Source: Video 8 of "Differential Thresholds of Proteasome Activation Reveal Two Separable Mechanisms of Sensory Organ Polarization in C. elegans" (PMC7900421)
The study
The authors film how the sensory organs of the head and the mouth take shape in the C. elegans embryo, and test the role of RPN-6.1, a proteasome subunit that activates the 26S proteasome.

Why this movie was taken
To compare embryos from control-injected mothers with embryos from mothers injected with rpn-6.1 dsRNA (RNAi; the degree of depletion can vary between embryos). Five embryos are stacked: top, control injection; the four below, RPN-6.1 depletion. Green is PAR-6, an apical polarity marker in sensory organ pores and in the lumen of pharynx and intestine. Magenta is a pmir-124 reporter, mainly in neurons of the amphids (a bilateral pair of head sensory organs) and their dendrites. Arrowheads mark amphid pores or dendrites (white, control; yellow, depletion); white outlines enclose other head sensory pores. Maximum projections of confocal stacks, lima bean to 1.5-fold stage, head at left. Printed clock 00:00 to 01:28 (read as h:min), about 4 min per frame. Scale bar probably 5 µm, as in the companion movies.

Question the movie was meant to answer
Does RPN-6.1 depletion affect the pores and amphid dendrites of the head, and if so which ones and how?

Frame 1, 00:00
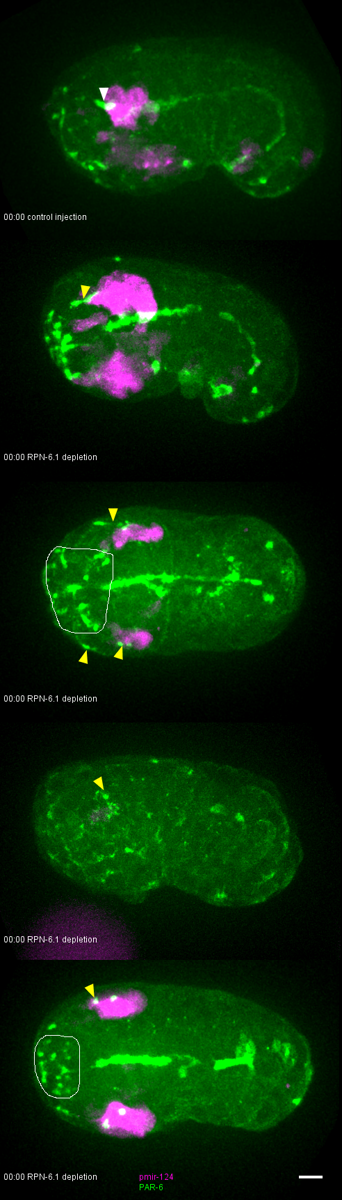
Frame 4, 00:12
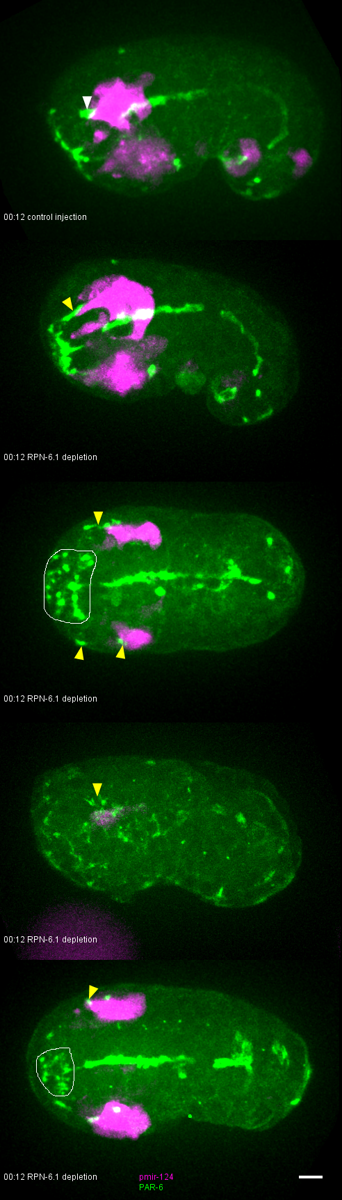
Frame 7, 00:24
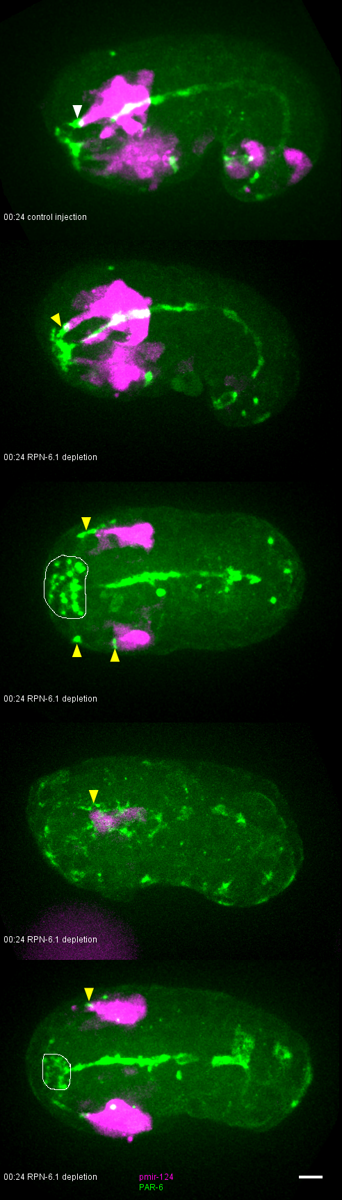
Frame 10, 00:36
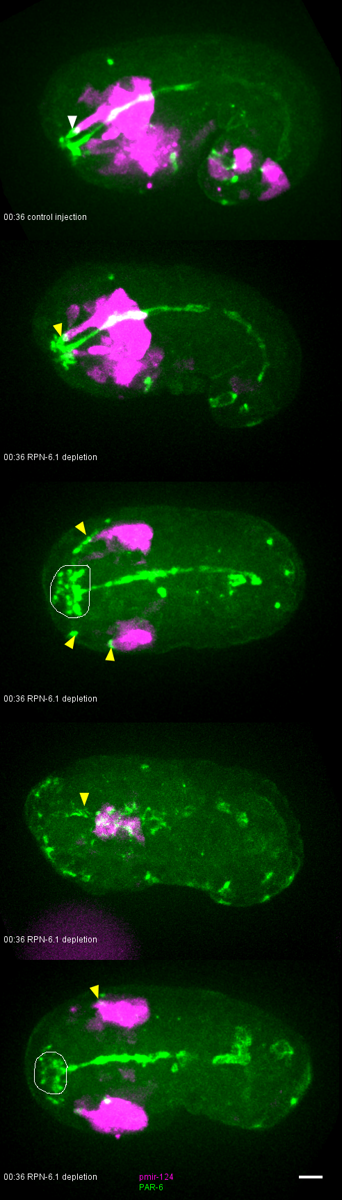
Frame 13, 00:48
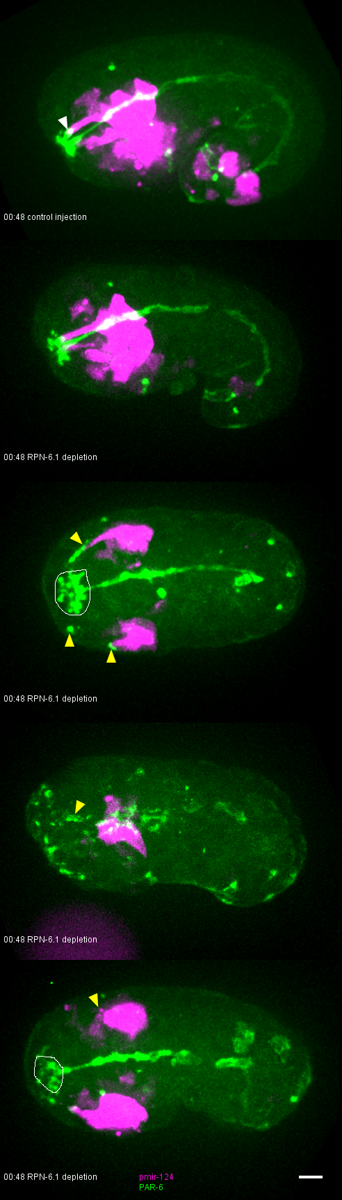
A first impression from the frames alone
Tail pmir-124 reporter stays weak in depleted embryos whose amphid reporter is strong. The control has clear reporter-positive tail cells at the start, and they become very bright by about 00:36. The first depleted embryo has amphid neurons at least as bright as the control and builds a comparable dendrite, yet its tail carries only faint signal to the end. The second depleted embryo shows essentially no posterior signal, and the fourth only small late spots. A simple stage delay should affect head and tail together. The mismatch may therefore mean that depletion delays or prevents neuronal differentiation or survival at the posterior end, separately from dendrite towing. Viewing side, imaging depth and incomplete coverage of the tail are strong alternatives.

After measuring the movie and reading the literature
Faint tail reporter in depleted embryos, cause open
In six of six proteasome-depleted embryos a neuron reporter is faint or undetected in the tail although the head is bright, while three of four comparable undepleted embryos show it clearly, but one undepleted embryo overlaps and nothing here tells a biological effect from reporter variability, viewing angle or stage.

The tests that would decide this cannot be run on these files: identified tail neurons in full stacks, embryos aligned by body shape, and an integrated reporter in depleted embryos. What can be said concerns reporter brightness only.

The first reader's observation holds. In the control, tail cells brighten until they saturate, and the tail-to-head ratio climbs from 0.086 to 0.280. In the first depleted embryo, filmed from the same side with an equally bright head, it climbs from 0.003 to 0.034. Two further depleted embryos stay at zero and the fourth reaches 0.023 late. Video 9 adds two depleted embryos at zero, giving 6 of 6, but no new control: its control is the same animal.

Are untreated embryos different? Three movie panels carry the same reporter line. In Video 5 the ratio reaches 0.16, as high as the control at its early frames. In Video 7 the embryo with one ablated pore reaches 0.098. The other reaches only 0.036, matching the first depleted embryo, and drops to zero at the strictest setting. So 3 of 4 undepleted embryos stand clearly above all six depleted ones and one overlaps. Comparing embryos when their head reporter covers the same area does not close the gap: at about 7.5% the four undepleted values are 0.024 to 0.160 and the three depleted values zero; at about 10% three versus three, again without overlap. At 4.5% one wild type is also zero. Rank tests range from p = 0.013 to 0.088 by threshold, and to 0.203 without the movie's control. This overturns my first view that the control was simply unusual.

A cause is not shown. The strain's reporter, mjEx142, is by name an extrachromosomal array, and such arrays are often mosaic and variable. The authors say the reporter is much weaker in phasmid neurons than in amphids. Variable copy number, different sessions, unknown contrast settings and unmatched stages could give a small sample like this; I put that at about 65%. A one-sided 6 of 6 counts against pure chance. A posterior delay or reduction of the reporter remains possible, about 27%. Late signal in 2 of 6 depleted embryos fits delay better than loss; failed differentiation or cell death has no direct support.

The paper says the marker does not change, citing head-cropped Figure 5B. Figure 6 shows the tails without comment. Supplementary Figure S1 and Figure 7C use other markers, and the supplementary phenotype table scores no tail neurons. The paper's claim is therefore untested for the tail, not refuted. Tail counts in many injected controls and depleted embryos with the integrated line would decide it.

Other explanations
1. Depletion lowers or delays reporter in posterior ciliated neurons more than in amphids (about 27%). For: the counts and matched values above; depleted 1 and 4 rise late, as a delay would. Against: V7 right overlaps; significance depends on threshold and on the single injected control; no identified cells. The late rise fits delay better than loss, in 2 of 6 embryos; the other 4 do not discriminate.
2. Posterior neurons fail to differentiate or die (about 8%). For: no tail signal above threshold in 4 of 6. Against: signal appears in 2 of 6; no death or fate marker.
3. View and depth alone: cannot explain depleted 1, which has the control's lateral view; V5 and V7 start in a view like depleted 2 and 4 and do show a caudal crescent in 2 of 3.
4. Display scaling alone: background is 0 in V8 and V9 but 8-16 in V5 and V7 right, so a higher black level could hide dim tails. Against: the V8 control also has background 0, and V5 and V7 middle stay positive with threshold 60.
5. Stage alone: not matched by body shape. Depleted 2 and 3 never reach 7.5% head area, so they are uninformative there.

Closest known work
PMC7900421 (source, opened): nearest. Same embryos; weak PHA/PHB reporter in wild type; marker said to be unchanged after depletion. What is left: the tail-to-head comparison across embryos, which it shows in Figure 6 but does not report.
PMC5982835 (opened at passages): extrachromosomal arrays frequently mosaic and variable; no mir-124, no depletion.
PMC10981687 (opened at passages): embryonic microRNA promoter atlas including mir-124p (ASEL); no depletion; phasmid data not found in the passages read.
PMC6400498 (opened at passages): amphid rosette and collective dendrite extension; no relevant tail result found.
PMC9428126 (search opening only): proteasome subunits in the germline.

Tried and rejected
My first reading, that the control is the outlier and the difference an artefact, did not survive the check: at early frames V5 equals or exceeds the control, V7 middle is not faint, and matching for head area keeps the gap. I had counted V6 and V7 middle as 'faint wild type'; V6 is a different line and earlier, V7 middle reaches a peak of 216 above background.
First ratios without local background inflated V5, corrected in a check. V9 as an independent control: rejected, same embryo. Excluding small granules (probably gut autofluorescence, inference) lowers V7 right from 0.036 to 0.020 and weakens the group test to p = 0.037. A dim reporter overall: rejected for depleted 1. Not possible here: full z-stacks, cell identity, body-stage alignment, integrated line in depleted embryos. One search for proteasome depletion and neuron differentiation found no matching result; a limited search.

